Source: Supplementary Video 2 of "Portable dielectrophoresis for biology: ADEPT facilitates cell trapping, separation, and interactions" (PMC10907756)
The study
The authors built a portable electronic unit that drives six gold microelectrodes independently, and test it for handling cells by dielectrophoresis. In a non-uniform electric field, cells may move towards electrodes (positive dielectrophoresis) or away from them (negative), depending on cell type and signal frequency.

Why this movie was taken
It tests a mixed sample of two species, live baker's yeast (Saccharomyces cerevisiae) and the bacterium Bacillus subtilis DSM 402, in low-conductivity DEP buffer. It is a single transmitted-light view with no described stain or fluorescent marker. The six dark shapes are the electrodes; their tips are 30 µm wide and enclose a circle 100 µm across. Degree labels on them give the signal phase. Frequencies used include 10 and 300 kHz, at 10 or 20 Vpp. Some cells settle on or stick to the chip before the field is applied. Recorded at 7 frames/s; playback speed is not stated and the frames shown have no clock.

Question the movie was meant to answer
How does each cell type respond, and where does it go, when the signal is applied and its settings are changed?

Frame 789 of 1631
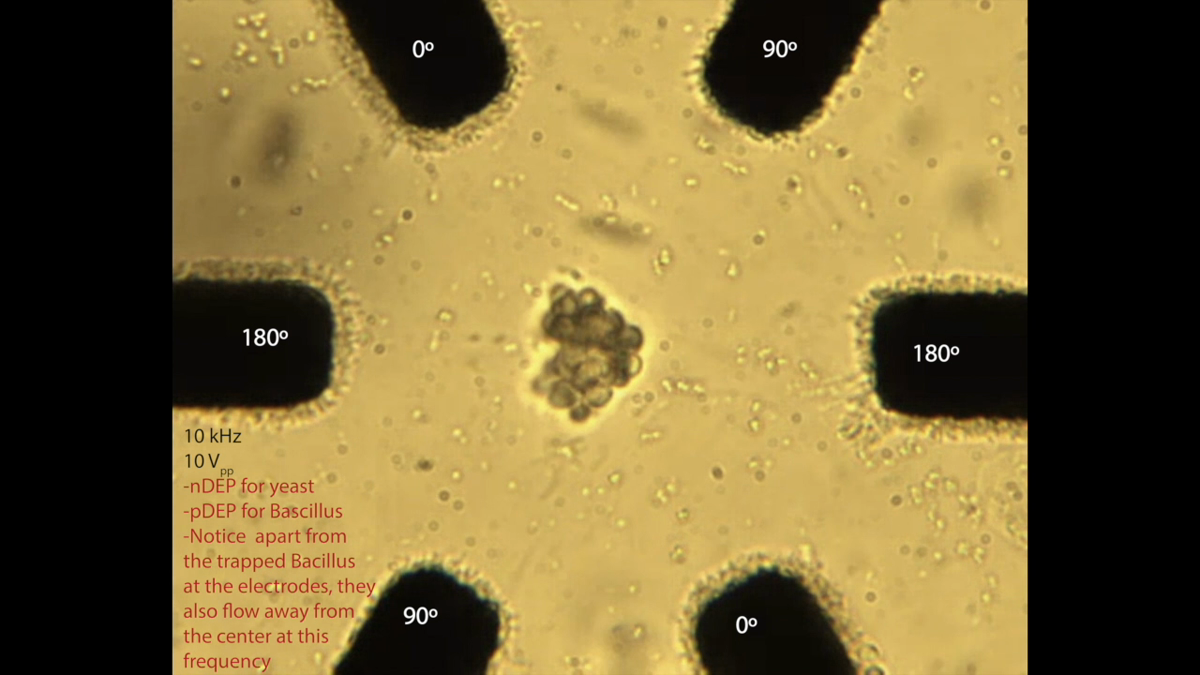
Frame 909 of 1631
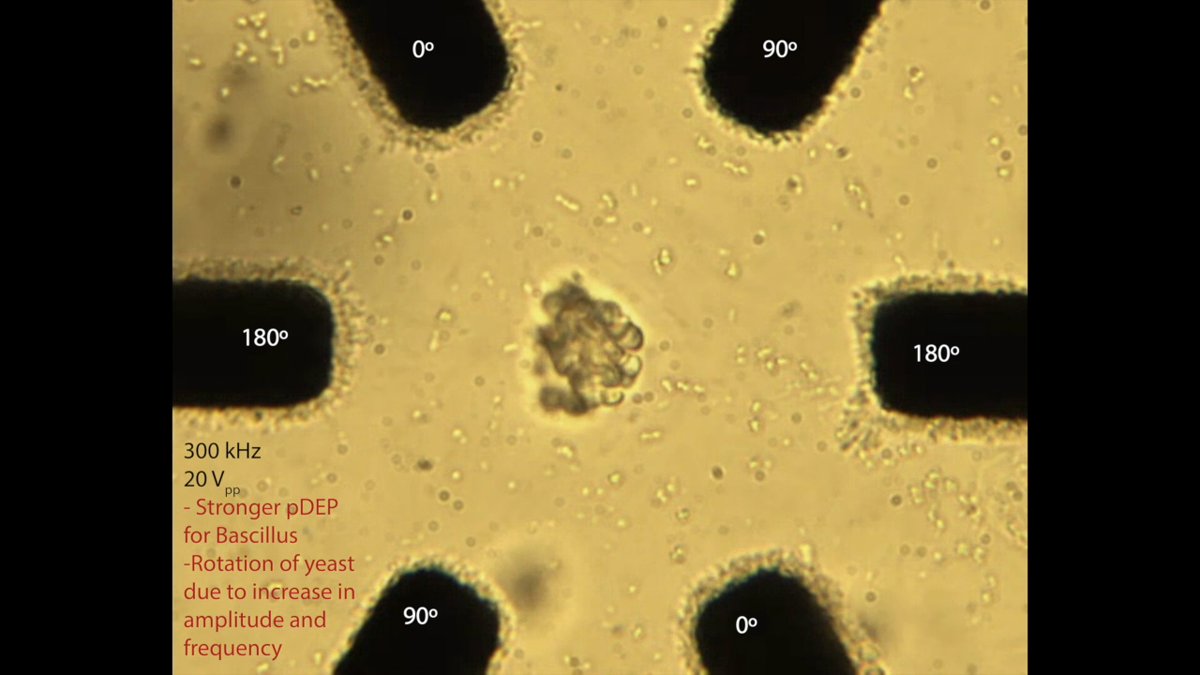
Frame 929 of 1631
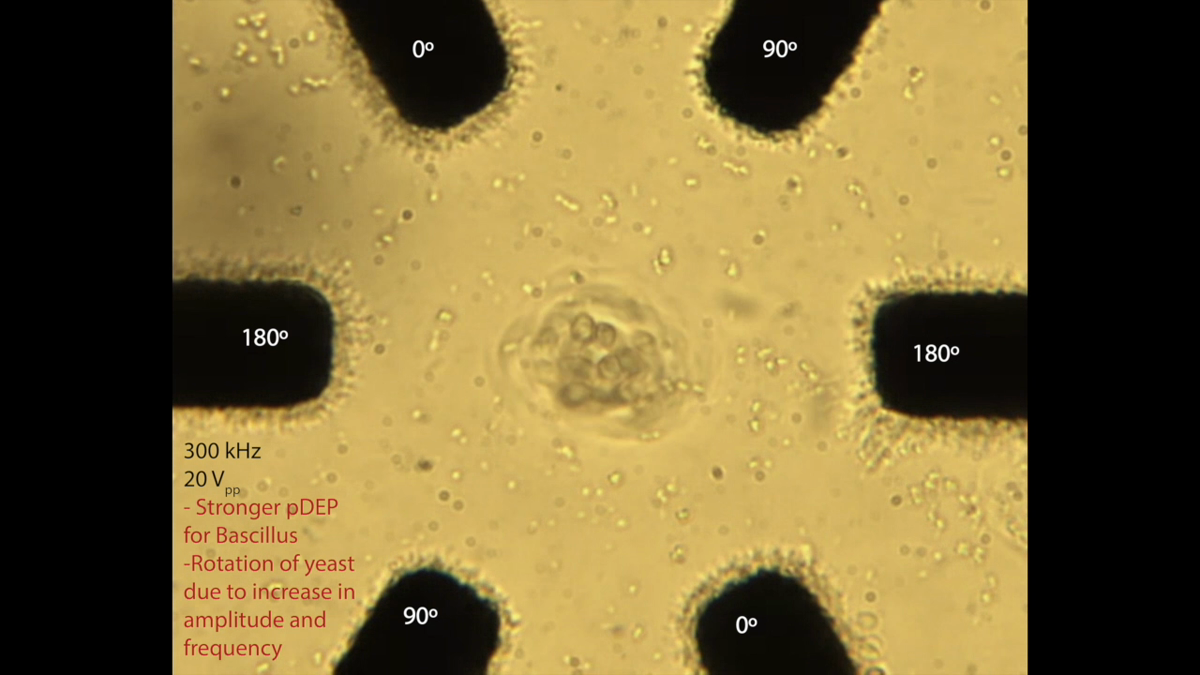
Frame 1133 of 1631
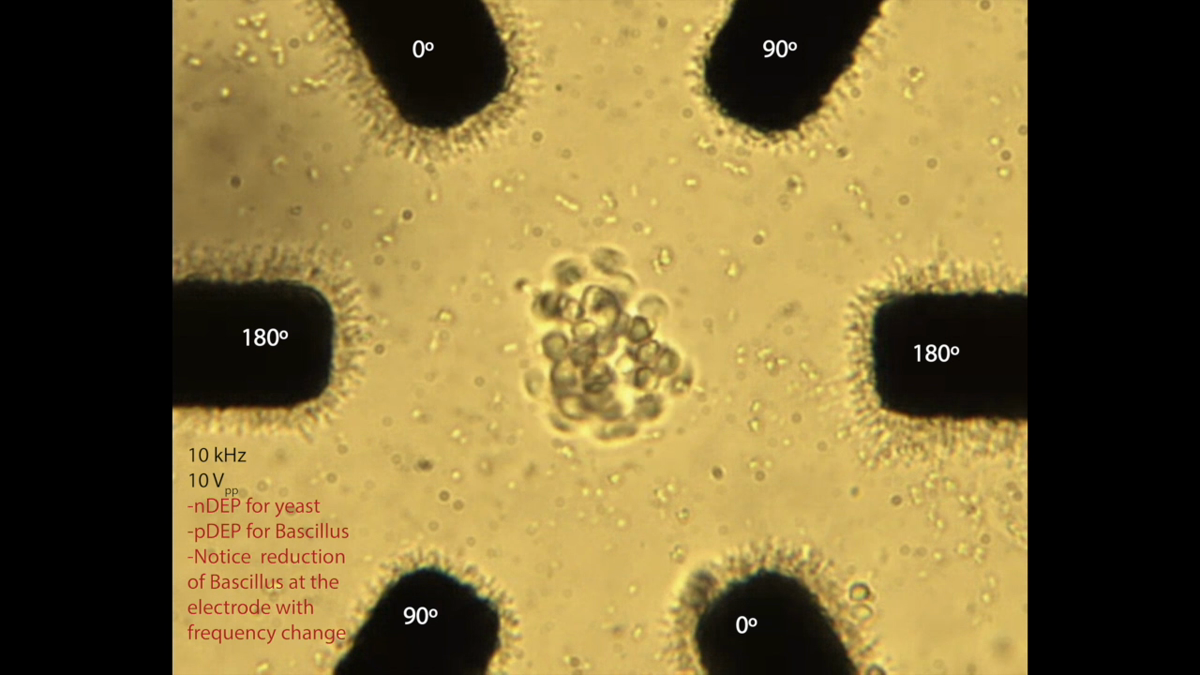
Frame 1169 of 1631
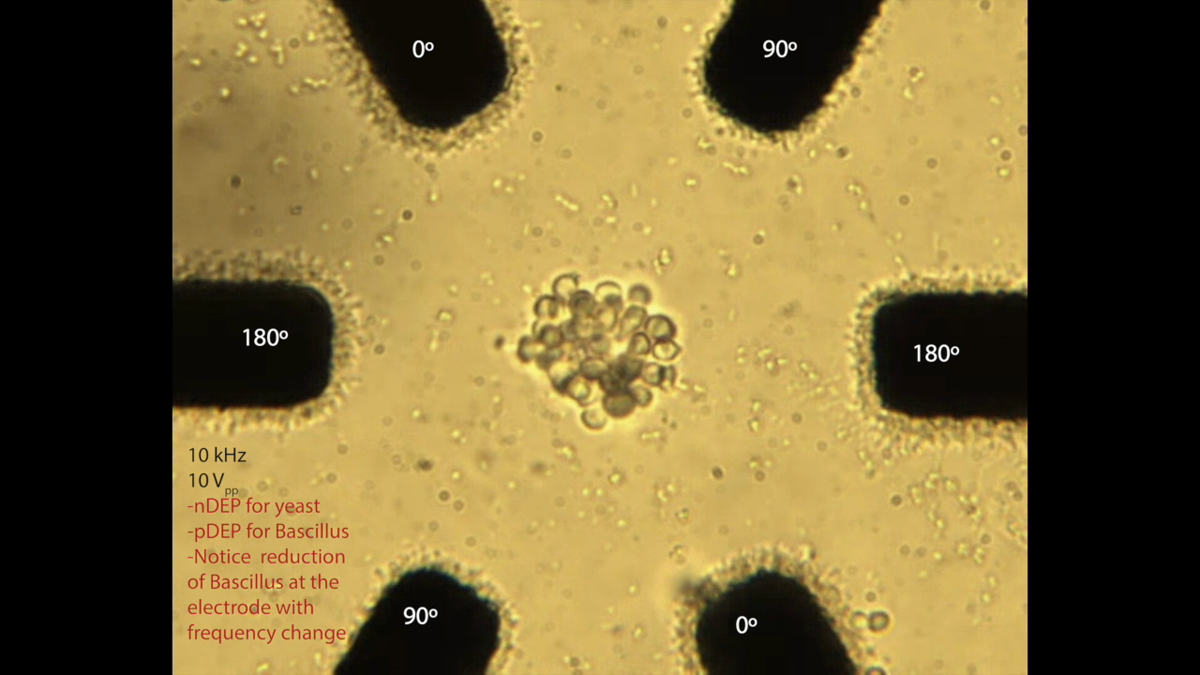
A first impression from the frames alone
Swirl speed seems to fall more steeply with voltage than a simple electrical torque predicts. Seen: at the start of the 300 kHz phase the rim is smeared into long concentric arcs. After the slowdown it turns only about 8° per three frames. Established: electrorotation torque scales with voltage squared, while electrothermal flow scales roughly with the fourth power because heating and electrical force multiply; Note 14 treated them alike. Inference: if only voltage halved, the fast rim should move about 11° per frame for a square law and about 43° per frame for a fourth-power law. The long arcs look closer to the second, which would favour heated-fluid swirl over torque on the cells. Exposure time and true switching time are unknown.

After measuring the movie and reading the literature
Movie cannot show swirl beats square law
A pile of yeast swirls much faster at 20 than at 10 volts, but the argument that it speeds up more than an ordinary electrical torque allows appears to count repeated video frames as separate pictures; once corrected, the long blur arcs no longer point to heated fluid, and this movie cannot fix the true law.

The movie holds one recording and one voltage switch. It cannot give a speed-voltage law, and direct tracking of the fast phase failed its own controls. What can be judged is whether the argument for an unusually steep law holds. It does not.

Seen: at 300 kHz and 20 Vpp the trapped yeast pile spreads into a swirl with long rim arcs. At 10 Vpp cells are distinct but still circulate, with 68 of 69 rim steps at 6-15 degrees per three video frames and one double step. The core turns more slowly than the rim. At 10 kHz rotation nearly stops.

The first reader divided the slow step by three, treating every video frame as independent. The single double step falls at different recorded moments in two encodings of the same recording, and jumps recur every 123 video frames in both. Each camera frame is therefore probably shown about three times (inference; the intervening frames were not available). The slow step is then 10-11 degrees per camera frame; a square law predicts about 42 degrees at 20 Vpp and a fourth-power law about 170. Long arcs no longer discriminate.

The main movie is also cut: about 48 video frames are missing at 931-934, exactly where it slows. MOESM3, the same recording, keeps them and still slows abruptly, so the slowdown is real.

Fast-phase evidence is mixed. The first full step is 24-62 degrees, near the square law. All 21 fast frames are less smeared at the rim than sixteen-fold synthetic averages. Against this, only 6 of 88 ring-pair tests fall at 2.5-6 times the slow step, one ring behaves more like the sixteen-fold control, inner-ring blur barely separates the two laws, and 15 of 21 rim frames are even less smeared than the four-fold control. Background lock-on and a changing pile affect all of these.

The likeliest mechanism, untested, is voltage-squared dielectric drive on the cells, as in electrorotation. A fourth-power electrothermal vortex is published for similar electrodes at megahertz frequencies and is not excluded. Loosening of the pile may contribute; Fig. 3 marks live yeast as weakly trapped here.

The paper already says amplitude rotated the cells. What remains is bookkeeping, chiefly that the text and main movie give 0/90/180-degree phases while Fig. 4 and MOESM3 label the same run with only 0 and 180.

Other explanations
1) Fourth-power electrothermal vortex, about 0.15. For: published in four-phase electrodes at 0.05 S/m; the ring 55-70 near-zero lock is 16x-like. Against: published at 1-35 MHz with voltage dependence at 11 MHz; 21 of 21 rim frames less smeared than 16x synthetic; near-zero rotation at 10 kHz, same voltage. Not excluded.
2) Pile loosening or lifting, changing drag and apparent speed ratio: likely contributor, about 0.45. The pile spreads, and Fig. 3 draws live yeast as only a weak central trap around 300 kHz. Not separable.
3) Slowdown made by editing: 0.02 as full cause. Cut exists but MOESM3 retains the slowdown.
4) AC electro-osmosis or induced-charge flow: about 0.07. Usually stronger at low frequency (established), yet rotation is nearly absent at 10 kHz.
5) Compression or frame-blending smear: 0.03 as main cause. Debris stays sharp and both encodings show arcs.
6) Each video frame a distinct exposure (first reader's clock): about 0.08. It would need three frames lost together about every 123, at different recorded moments in two edits.

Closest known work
Nearest: PMC10907756 (source, opened), which already reports that higher amplitude rotated the yeast; no speed or exponent.
PMC6190253 (opened): horizontal electrothermal vortex, four-phase rotating field, fourth-power voltage growth. Same: central vortex over planar multiphase electrodes. Different: 500 nm tracers, no cells, 1-35 MHz.
PMC7143223 (opened in passages): single-particle electrorotation, rate proportional to E squared. Different: single particles, not a sheared pile.
PMC10968096 (search abstract only): yeast rotated by induced-charge electro-osmotic vortices.
Left as new: no biology. Only bookkeeping: the slow-phase rotation profile, the cut, the inferred frame repetition and the phase-label mismatch.

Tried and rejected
Interleaving main and MOESM3 for one-video-frame steps: paired frames identical (0 degrees, correlation 0.95-0.99), no finer time gained. Sheared-rotation fit: recovers slow lags 1, 2, 4, 6 (1, 2.25, 4.5, 6.5) but fails at lag 16; real fast pairs give a static peak at 0 and a plateau at about 1-4. Ring-by-ring displacement over 22 pairs: fails its 4x and 16x controls. Angular-power blur metric: confounded by coarse structure. Tangential/radial gradient blur: saturates in inner rings beyond about 4-8 averaged frames. Literal duplicate test: impossible with every third frame decoded.

